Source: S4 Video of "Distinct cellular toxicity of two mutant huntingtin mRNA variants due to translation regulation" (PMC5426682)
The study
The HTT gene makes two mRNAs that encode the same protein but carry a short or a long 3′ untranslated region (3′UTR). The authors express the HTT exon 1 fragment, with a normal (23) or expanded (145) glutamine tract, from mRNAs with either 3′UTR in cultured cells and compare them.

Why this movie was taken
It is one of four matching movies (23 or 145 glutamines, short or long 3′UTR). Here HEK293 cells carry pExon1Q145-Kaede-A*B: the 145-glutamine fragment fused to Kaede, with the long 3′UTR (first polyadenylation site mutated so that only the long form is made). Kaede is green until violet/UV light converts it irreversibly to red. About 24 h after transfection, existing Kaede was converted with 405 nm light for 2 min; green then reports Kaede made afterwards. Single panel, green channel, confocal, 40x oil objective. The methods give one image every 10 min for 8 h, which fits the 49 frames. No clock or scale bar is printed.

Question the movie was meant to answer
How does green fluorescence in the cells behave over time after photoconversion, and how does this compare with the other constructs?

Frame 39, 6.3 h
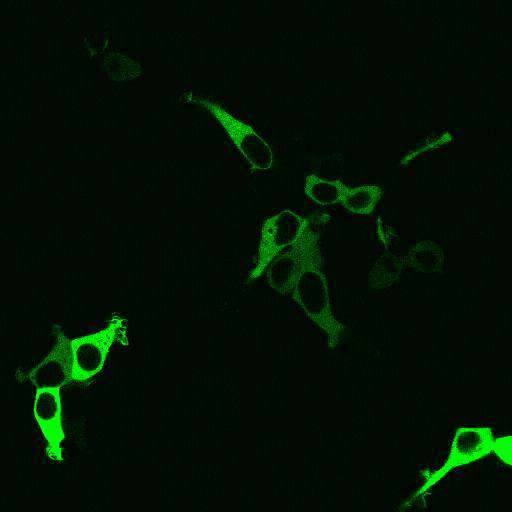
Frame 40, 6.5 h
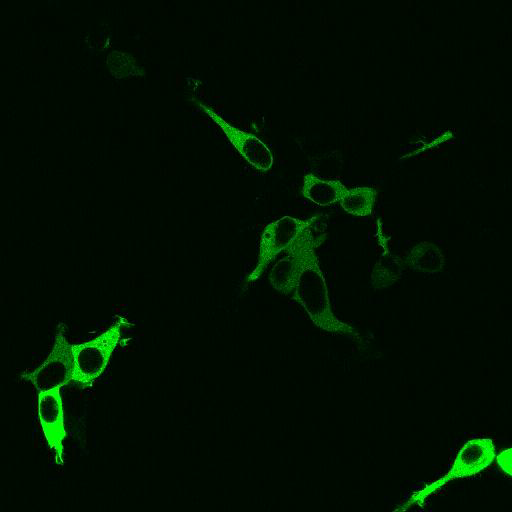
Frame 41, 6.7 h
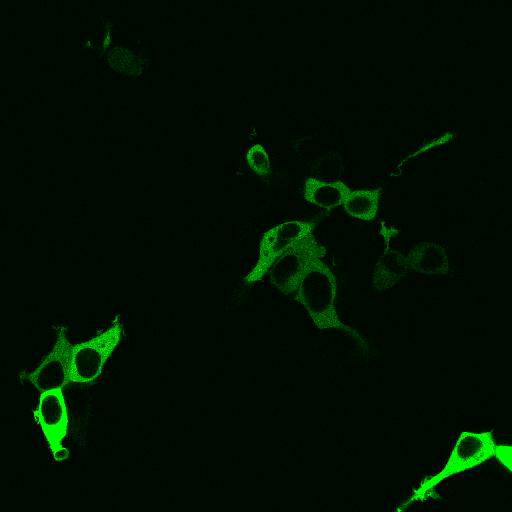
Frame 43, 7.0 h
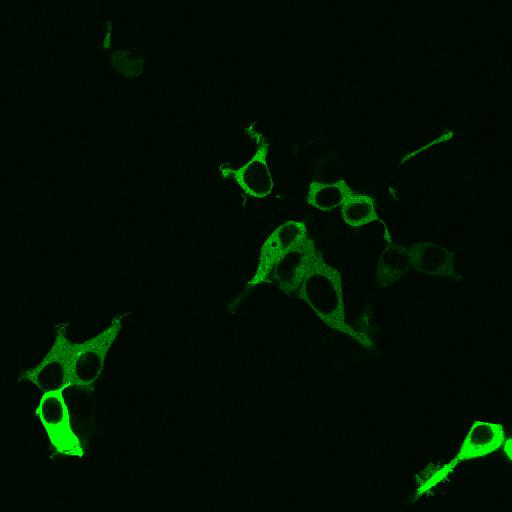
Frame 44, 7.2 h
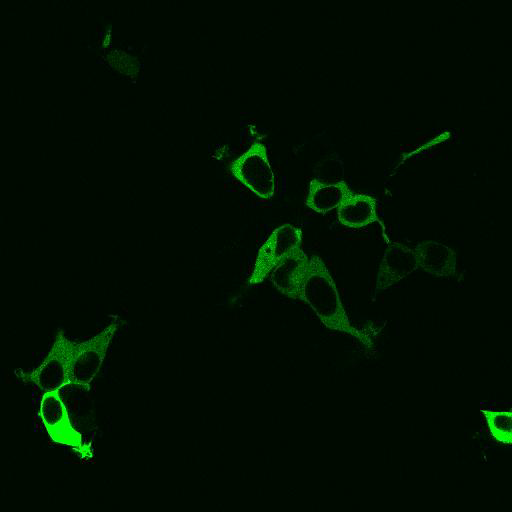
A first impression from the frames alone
Diffuse mutant exon 1 drains smoothly for most of an hour before a clear inclusion is seen. Seen: from 6.5 h the diffuse signal falls in steady steps. By 7.0 h the cell matches its dim partner, and by 7.3-7.5 h it is darker than the partner, while its nucleus stays outlined and its silhouette is nearly unchanged. A clear compact focus is seen only from about 7.3-7.7 h, with a tiny uncertain spot at 7.0 h. Kept shape and a steady partner argue against rounding or a whole-field focus shift. Inference: soluble protein may first enter small dispersed or out-of-section species, so depletion could be an earlier sign of aggregation than the inclusion. Leakage, thinning or a focus hidden outside the section remain possible.

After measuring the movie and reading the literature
Soluble mutant huntingtin drains, probably into a hidden inclusion
In one cell the evenly spread mutant huntingtin fades by about nine-tenths in some 90 minutes and is half gone before a clear clump is seen, but the clump may well have been growing just outside the thin optical slice, which one movie plane cannot decide.

The tests that would settle the claim, a z-stack and a co-expressed inert marker, do not exist in these movies. What follows is from single planes and few cells.

The event is real in the one cell named. Its diffuse mutant fragment falls from 230 to 18 counts between frames 39 and 49, half-time near 22 minutes, while the neighbour touching it stays between 83 and 103. That rules out bleaching or a focus change of the whole field. The start is uncertain, because up to half of the sampled pixels are near the ceiling before 6.3 h.

Does protein leave the diffuse pool before an inclusion exists? By the clear focus alone, loss leads in 2 of 3 cells that I could order, which on its face favours the first reader. But the body does not simply build up in the target: a spot on the nuclear rim at frame 43 gives way to haze at 44, a clear focus at 45, a dimmer one at 46 and a bright one at 47, in nearly the same place, with the nucleus indented there by eye. An inclusion moving through the section would do this. For frames 39 to 42 I found no independent sign of the body, and the nuclear haze measure is inconsistent between frames.

The other 2 cells are in the Q145 short-3'UTR movie. In one, the body forms in the plane: the faint blob and first drop come within one frame of each other, with a half-time near 25 minutes. It also had a rim spot at frames 5 to 8, lost from view at 9 to 11, so its focus may even have come first. In the other, the cell drains in about half an hour, leaving a dim blur that sharpens more than an hour later; the cell itself may have moved, and the blur's ownership is inferred. So an out-of-plane body can produce the apparent delay, but only 1 in-plane cell tests it. No such drain was seen in the two Q23 movies by eye; the automated count failed its control.

Dispersed oligomers alone should not darken the cytoplasm, since they would still fluoresce; this is inference.

The source paper shows fixed-cell inclusions and averaged, rising Kaede curves; I found no mention of single-cell loss. In HEK cells, loss of diffuse huntingtin fragment as a perinuclear aggresome grows is already published (PMC6322900), and inclusions growing within tens of minutes are too (PMC4785097). The observation stands; depletion before the inclusion is not supported, and not excluded.

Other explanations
(a) Protein first enters dispersed small species, inclusion later (about 8%). FOR: 2 of 3 cells show an apparent lead; no focus seen in the target for 30-40 min. AGAINST: 1 of 1 in-plane cell shows no lead; small mobile species should stay fluorescent in the cytoplasm, so dispersal alone should not darken it (inference); the remaining cytoplasm looks smooth. (b) Leakage (about 3%). AGAINST: outline persists and a focus accumulates. (c) Cell thinning, tilting or moving out of the section (about 5% alone, possibly a contributor). FOR: by frames 46-49 cell and nucleus are faint, and the focus dims and brightens. AGAINST: nucleus stays in plane and silhouette is kept through frame 45; partner steady. (d) Bleaching or whole-field focus change (under 1%): partner constant. (e) Clipping (under 1% for the drain): hides only the start. Percentages are judgement.

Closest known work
PMC6322900 (opened) is nearest: HEK cells with EGFP-HDQ72, confocal every 15 min for 15 h; cytoplasmic fluorescence falls while a perinuclear aggresome grows (3 cells plotted) and stays constant in aggregate-free cells. Same: cell type, exon 1 fragment, depletion with perinuclear growth. Differs: Q72, inducible, EGFP rather than newly made Kaede, slower; clusters said to feed the aggresome; no claim that loss leads the focus. Left as new: only the unproven possibility of a lead. PMC4785097 (opened): PC12 cells, 97Q, perinuclear inclusions grow in under 2 h, sometimes tens of minutes, from diffuse protein; cites Ossato 2010 for an oligomer step before inclusions (Ossato not found). PMC8368079 (opened): yeast, growth set by a cytoplasmic threshold. PMC3011017 (opened): Q145 exon 1-GFP soluble oligomers look the same as monomers. PMC2593798 (abstract only): juxtanuclear huntingtin inclusions indent the nuclear envelope.

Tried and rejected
Whole-field bleaching or focus change: rejected, partner steady. Nuclear haze gradient as an early detector of an off-plane body: asymmetric towards the focus at 42 and 44, absent at 43 and 45-47, direction variable before; suggestive only. Nuclear solidity: mask leaked at 43 and 45-47, not used. Gaussian fits at frames 41-42: fitted the cytoplasm corner, not used. Automated focus count: failed its control, firing as often in Q23 movies, so the absence of drain and inclusions in Q23 rests on eye alone. Fixed-patch trace of the later S3 left-hand cell: the cell moves, not used. Main lower cell: clipped until about frame 48, then 123 with a large focus at 49, order unresolved.

